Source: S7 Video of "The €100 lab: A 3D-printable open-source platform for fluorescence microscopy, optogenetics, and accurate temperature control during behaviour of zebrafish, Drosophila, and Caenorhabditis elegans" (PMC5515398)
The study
The authors build a modular device from 3D-printed parts, a Raspberry Pi computer with a colour camera, and Arduino-based light and temperature control. They try it on small laboratory animals (zebrafish larvae, Drosophila and C. elegans) for microscopy, behavioural filming and stimulation of neurons.

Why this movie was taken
It is an example of behavioural filming. Adult Drosophila melanogaster are free to move in a custom chamber made of a 3D-printed chassis and two glass microscope slides. It is an ordinary colour recording with no fluorescent marker, and no opto- or thermogenetic stimulus is mentioned. Genotype, sex and age are not given. There is a single panel, showing the chamber, with no printed clock, labels or scale bar. The paper calls it a 10-s video and says its videos were taken at 42 frames per second; the file has 408 frames. The exact lighting is not stated for this movie. The footage was meant as input for tracking software that notes each animal's position and orientation.

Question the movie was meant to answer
Where is each fly, which way does it face, and how do its position and behaviour change over the recording?

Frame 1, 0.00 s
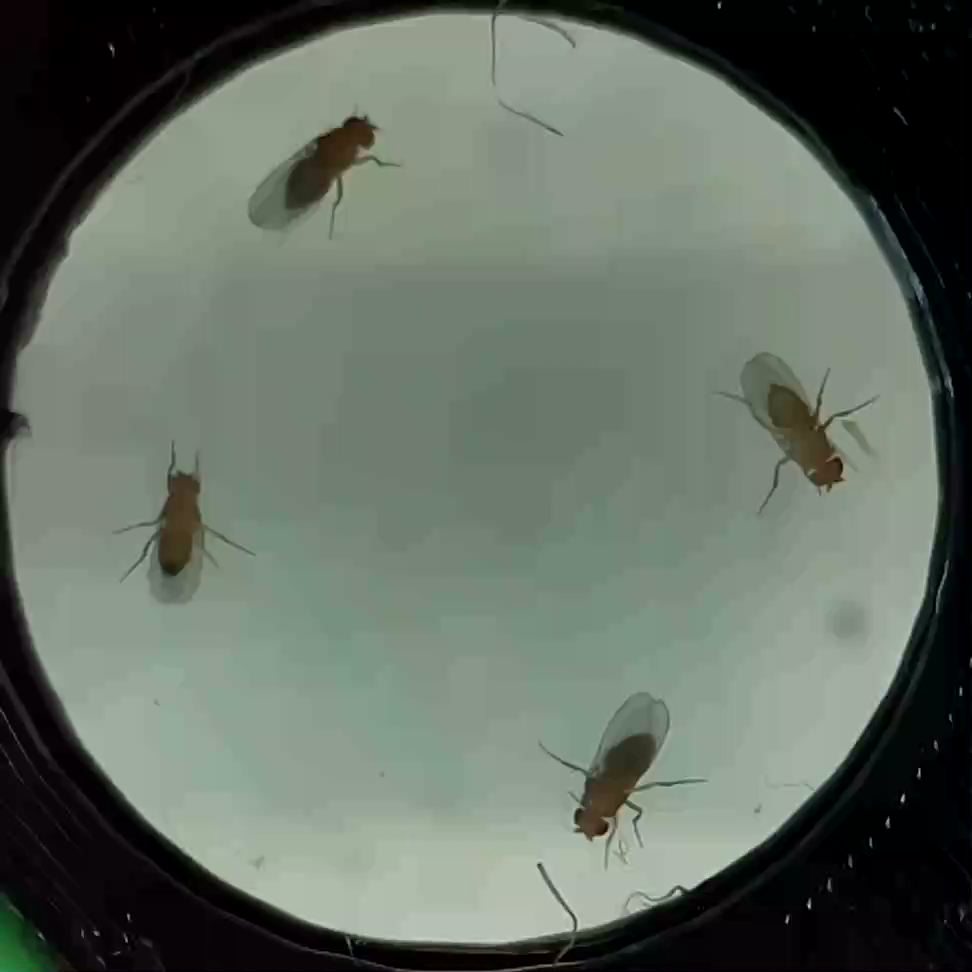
Four adult *Drosophila* share a shallow arena between two glass slides, where walking is probably their main way of getting about. In work on other flies, descending neurons from the brain carry commands to start, stop and turn. Leg circuits in the ventral nerve cord turn these into stepping, often with three legs in stance while the other three swing. Vision, antennal smell and air-current sensing, and touch from leg and body bristles guide the route. No stimulus is mentioned, so the recording should sample spontaneous walking, pausing, grooming and social encounters through each fly's position and heading.

At this moment the flies are dispersed, more than two body lengths apart, and all occupy the outer part of the arena, leaving its centre empty. This fits the known preference of flies for edges (PMC3468593), though one frame cannot establish it. None points straight at the wall: three angle obliquely toward it, while the smallest points along it with both forelegs reaching ahead. Its small body and dark abdominal tip hint that it is male. Two flies, the smallest among them, show the underside, with the wings behind the abdomen, and two show the back, so the animals probably use both glass surfaces. All four keep their wings folded, so none is flying or extending one wing in courtship song. Three have splayed, supporting legs; the fourth shows legs on one side only and is probably tilted. Whether any fly is mid-stride needs later frames.

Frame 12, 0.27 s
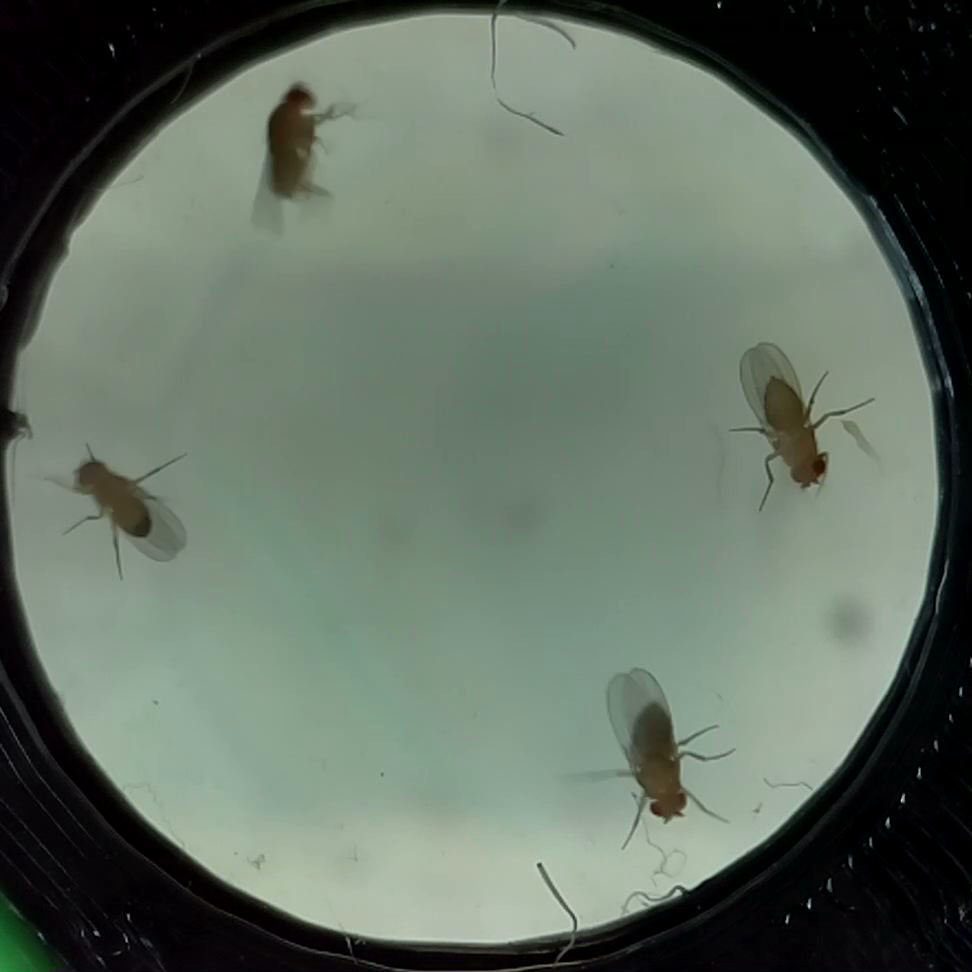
Three flies are now turning, while the fourth barely moves. The small, possibly male fly swings about 50° toward the nearest wall and walks forward, repeatedly re-placing its legs. The fly nearest the fibres turns about 40° while shifting sideways by about a third of a body length, with one leg blurred, probably in swing; a thin fibre hangs at its foreleg and changes shape as the leg moves. Such turns probably come from descending commands that bias stepping between left and right legs. The fourth fly swivels slightly while most of its feet keep their positions, so its leg joints can shift the body over planted feet.

The remaining fly turns gradually until about 0.17 s, then lurches and rolls within 0.05 s, ending in profile with its legs gathered on one side. Its wings stay folded and it moves less than a body length, so this is not sustained flight. It was already tilted before the lurch, so it may have slipped or stepped between surfaces; a brief jump is also possible.

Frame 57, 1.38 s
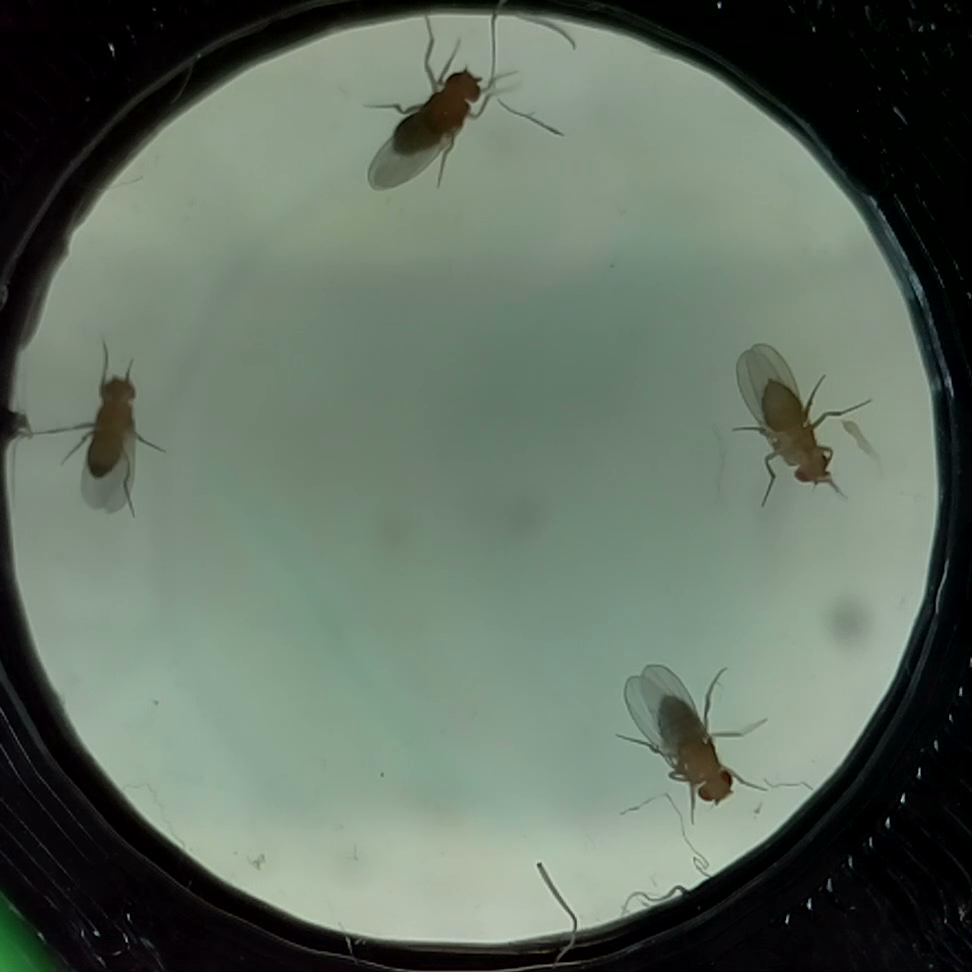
The small, possibly male fly has switched from approaching the wall to following it. It reaches the edge nearly head-on by 0.64 s, then turns through roughly 75° by 1.18 s and walks parallel to the wall, one leg extended toward it. Touch from the forelegs or head probably triggers the turn, although the fly could also see the wall. This supports edge preference more directly than the starting positions did.

The lurching fly has legs spread on both sides by 0.44 s, so it regained footing quickly. It then advances about a body length along the edge, its heading swinging from side to side, and slows near a fibre.

The stationary fly keeps its middle and hind feet planted while its head rotates and its forelegs move beside it. This is probably head grooming, which frees the forelegs while four legs support the body. The fourth fly turns about 20° beside loose fibres; one changes shape, so its legs have probably snagged or pushed it.

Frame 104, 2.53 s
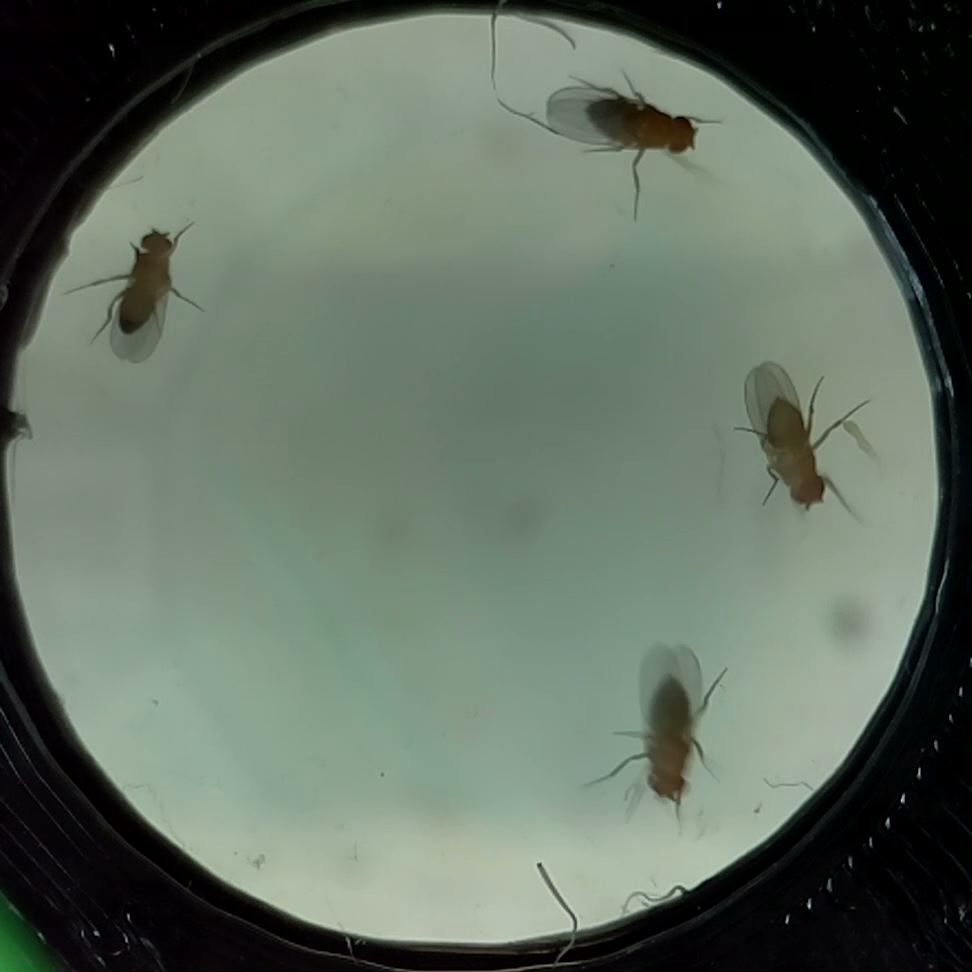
The fly that lurched loses its balance again: it tilts from about 1.45 s, blurs within one frame at 1.55 s and lies in profile until about 1.65 s, with its legs toward the wall, before its back faces the camera again by 1.74 s. It was just reaching the hanging fibre with a leg on the wall, so a slip while bridging wall and glass is likely, though a snag or brief jump is possible. It then passes the fibre, which hardly moves, and advances just over a body length along the edge in this interval, turning about 60°.

The small, possibly male fly also keeps following the wall, advancing about a body length in short bursts, with a lull around 1.6-1.8 s and another after 2.3 s. One leg is spread wallward, so touch or vision probably keeps correcting its heading.

The fly in the loose fibres rotates about 40° by 2.3 s, then partly back. The fibre by its head has left its former place, which strengthens the idea that its legs snagged it.

The grooming fly keeps rotating its head until about 2.33 s, then shifts forward and extends a foreleg while its middle feet hold. This is probably a pause in grooming, perhaps the start of walking.

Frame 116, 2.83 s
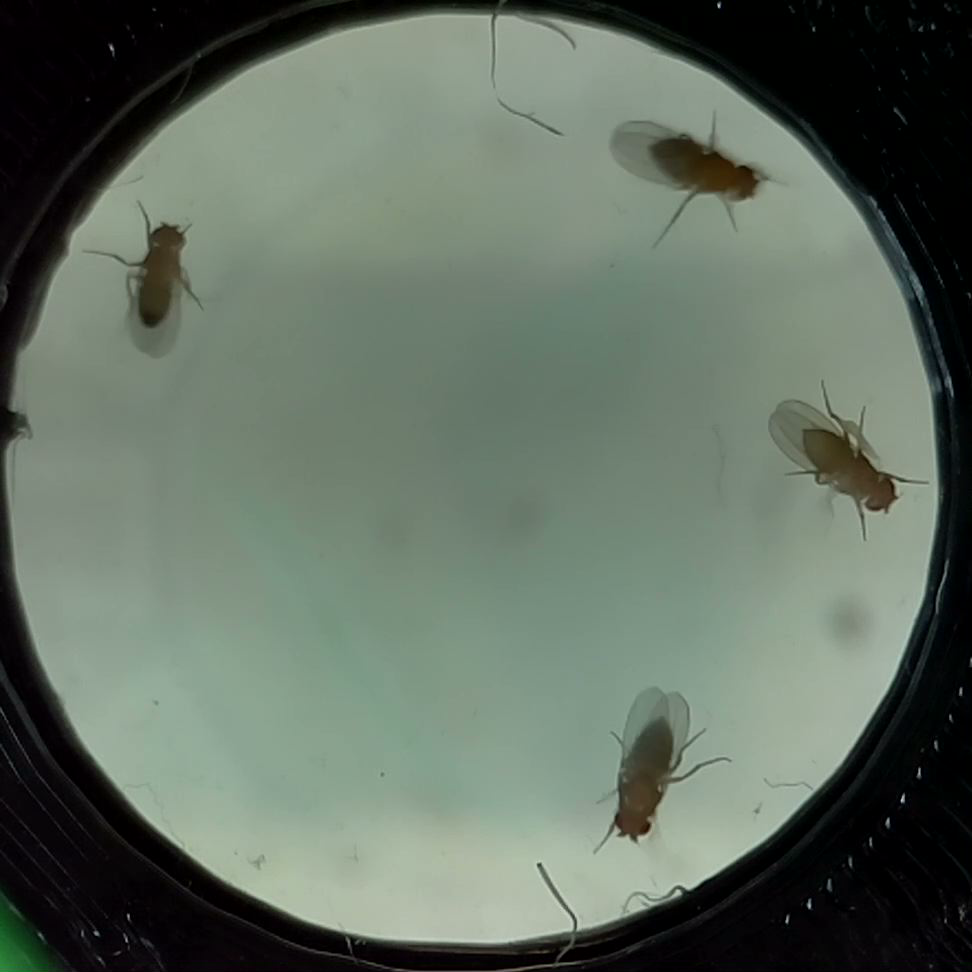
The fly that had extended a foreleg now commits to walking, which supports the idea that it was leaving its grooming bout. It advances about 0.4 body length and turns roughly 30° toward the nearby wall, mostly by 2.73 s. Its wall-side middle foot stays planted as the body pivots past, while both forelegs are re-placed ahead. The ventral nerve cord is probably prolonging stance on the inner side of the turn while the other legs step, and releasing the forelegs from grooming for walking.

The fibre-crossing fly walks steadily for another half body length. Its heading swings away from the wall until about 2.7 s, then partly back, as if correcting its course along the edge. The fly near the loose fibres shuffles on the spot, then after 2.73 s advances about a third of a body length toward the edge. A thin looped fibre moves with its foreleg, so the leg is still snagged, but the load is too slight to hold the fly.

The small, possibly male fly stays in its lull. It re-places several legs and pivots about 10° back toward the wall with almost no forward progress.

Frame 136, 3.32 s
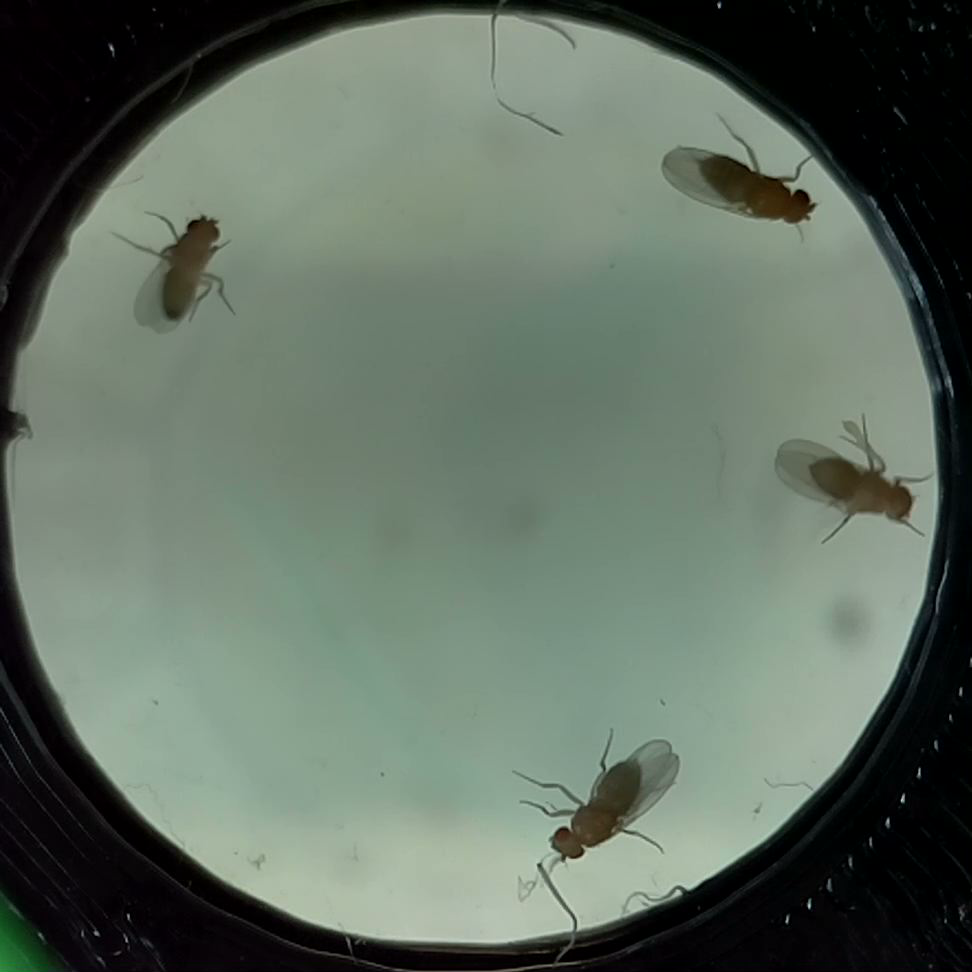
Two flies stop on reaching the wall while the other two walk on, so contact may now be pausing movement as well as steering it. The fibre-crossing fly advances about a third of a body length, mostly by 2.90 s, then nearly halts with a foreleg on the edge. Its supporting legs now show mainly on the wall side, so it has probably tilted and is bracing against the wall, much as it did just before its second lurch.

The former groomer gets a foreleg to the wall by 3.00 s, then only swivels, with its wings folded. Its wall-side middle foot is still planted beside a paddle-shaped piece of debris that has lain on the glass since the start, so the fly is turning about this foot rather than stepping. A second leg on that side bends toward the planted one, perhaps to rub it.

The fly near the loose fibres turns about 25° as it walks up to a thick fibre. A pale tuft appears by its foreleg, probably the thin fibre that the leg has been dragging, now balled up.

The small, possibly male fly ends its lull, advancing about a quarter body length and turning inward with the wall.

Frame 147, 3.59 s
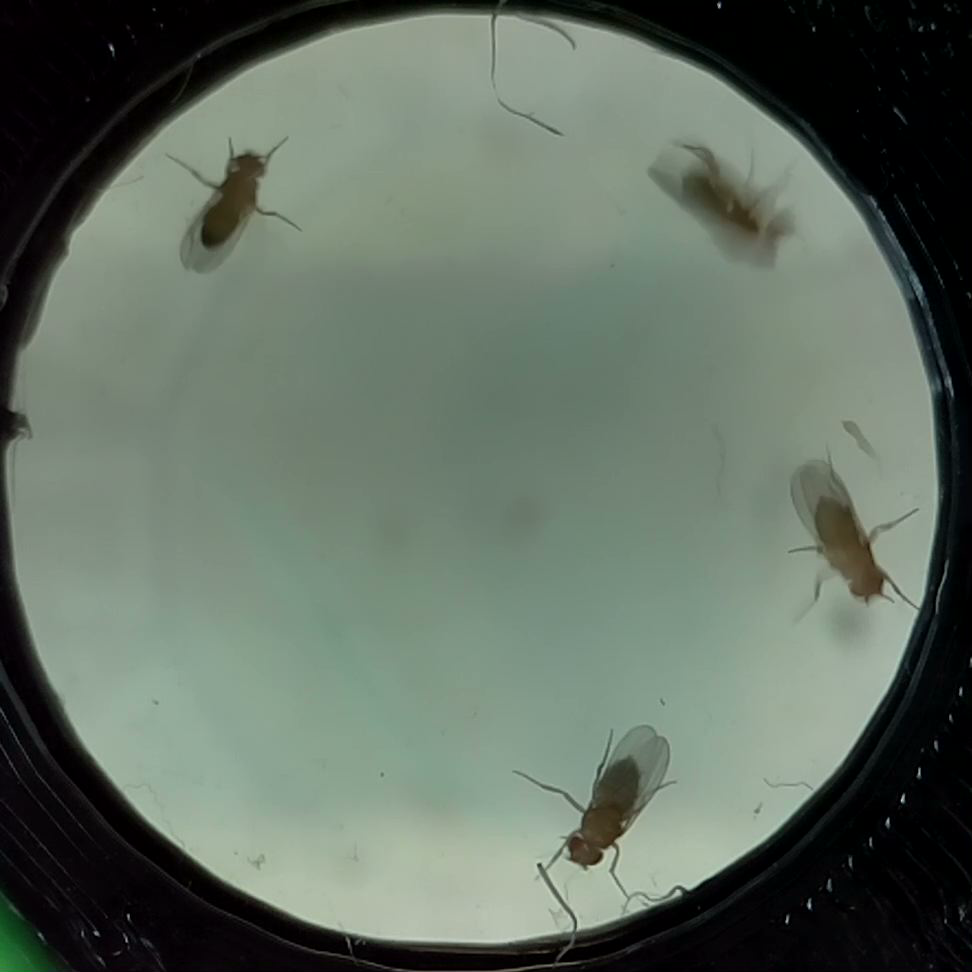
The former groomer's stop at the wall ends in a turn, which again fits wall contact redirecting walking. It rotates about 40° by 3.54 s and walks roughly 0.4 body length along the edge, with a wall-side foreleg reaching ahead. The middle foot that had stayed planted by the debris is lifted at last, and the debris stays where it lay.

The fibre-crossing fly holds its tilted, braced posture until 3.54 s, then lurches inward and blurs within 0.05 s, with legs now overlapping its body. It probably lost its footing and rolled, or pushed off in a jump. This is its third such lurch, after those near 0.2 and 1.55 s, and no approaching fly provides an obvious trigger. At least the last two began from a tilted posture with the legs toward the wall, which points to footing at the edge.

The small, possibly male fly speeds up to about half a body length, its heading swinging between steps. The fly at the fibres pivots about 15° over planted middle and hind feet while a foreleg reaches another fibre. The tuft moves with that foreleg, supporting a dragged fibre.

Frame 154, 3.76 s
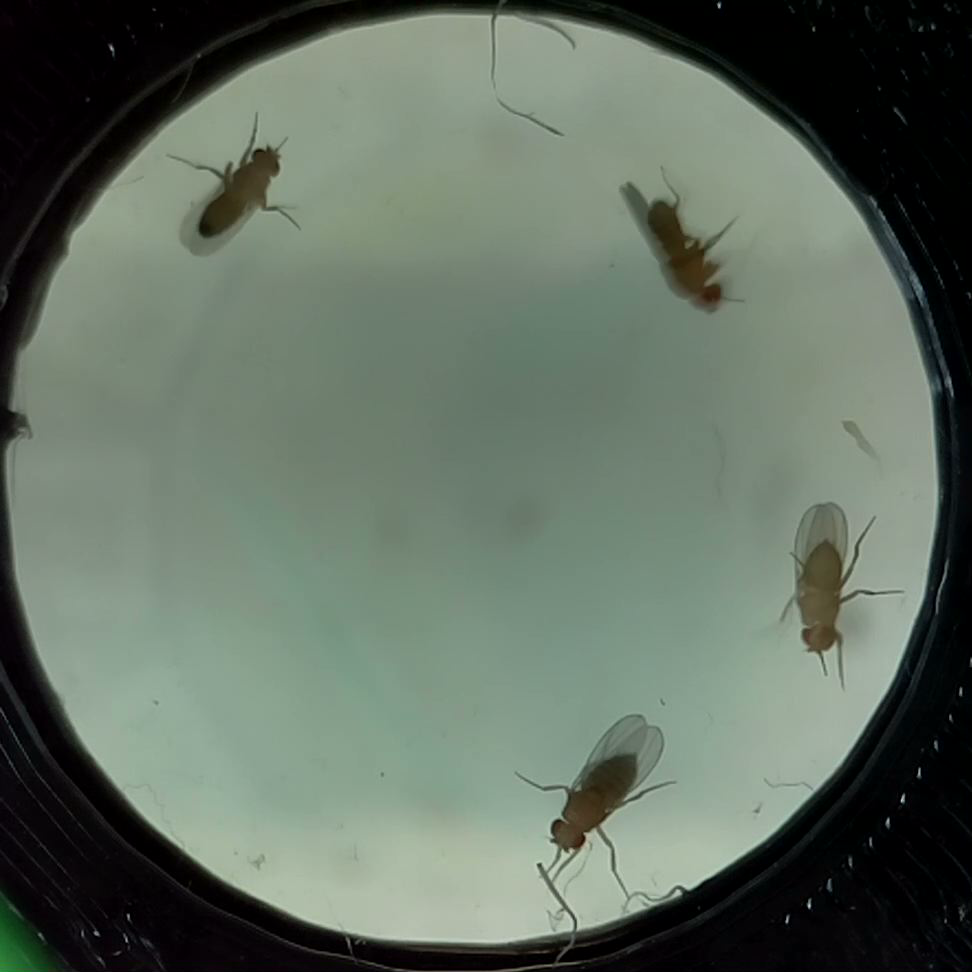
The fly that lurched off the wall is now on its side and probably struggling to right itself, which favours a lost footing over a controlled jump. It stays in profile, wings edge-on behind its back and legs toward the wall. Its legs change position between frames while its body shifts about a third of a body length inward and turns roughly 20°, with a blurred jerk near 3.69 s. Righting in flies generally relies on leg pushes and loss of foot contact as a cue; here it has not yet succeeded.

The former groomer walks another third of a body length and turns about 30° inward, mostly by 3.69 s, bringing its heading along the curving wall. This again fits wall-guided steering.

The small, possibly male fly slows, rotating about 15° over planted middle feet while re-placing a foreleg ahead. The fly at the fibres shifts slightly backward and sideways with most feet still planted, so it is not walking.

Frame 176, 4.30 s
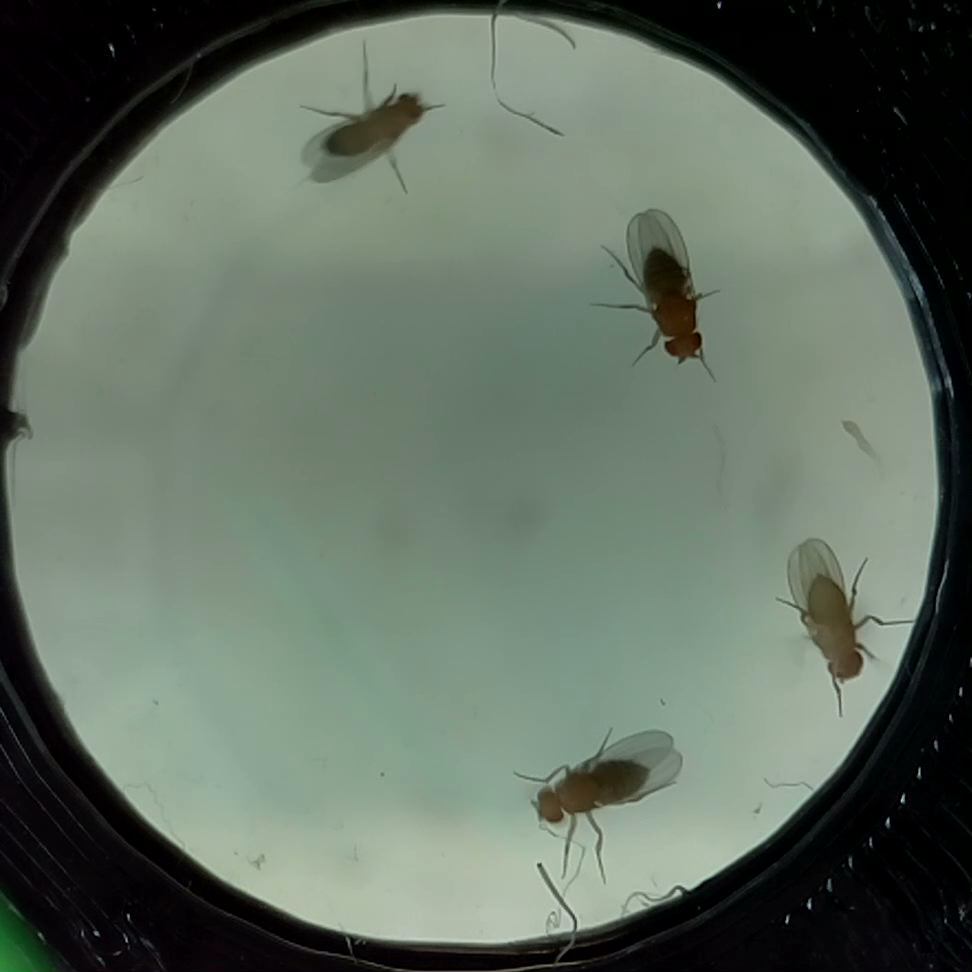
The fly that lurched off the wall rights itself, supporting the struggle reading. It stays in profile at 3.86 s, then a leg swings to its inner side near 3.93 s and the body rolls, so that its back faces the camera by about 4.05 s, roughly half a second after the lurch. By 4.13 s three legs brace on that side, and by 4.30 s legs spread on both sides with wings folded flat. The outstretched legs probably caught glass and levered the body over; in other work, adult flies grab the substrate with their legs and flip about that contact (PMC6710004).

The small, possibly male fly swings about 30° toward the wall by 3.86 s, then turns back roughly 50° while walking about a body length, mostly after 3.93 s. This overshoot and correction fits wall-guided steering.

The former groomer swings inward until 3.93 s, then about 45° wallward, barely advancing while a middle leg reaches the edge. It is probably sampling directions before recontacting the wall. The fly at the fibres holds until about 4.13 s, then pivots about 30° away from them, withdrawing its foreleg from the thick fibre.

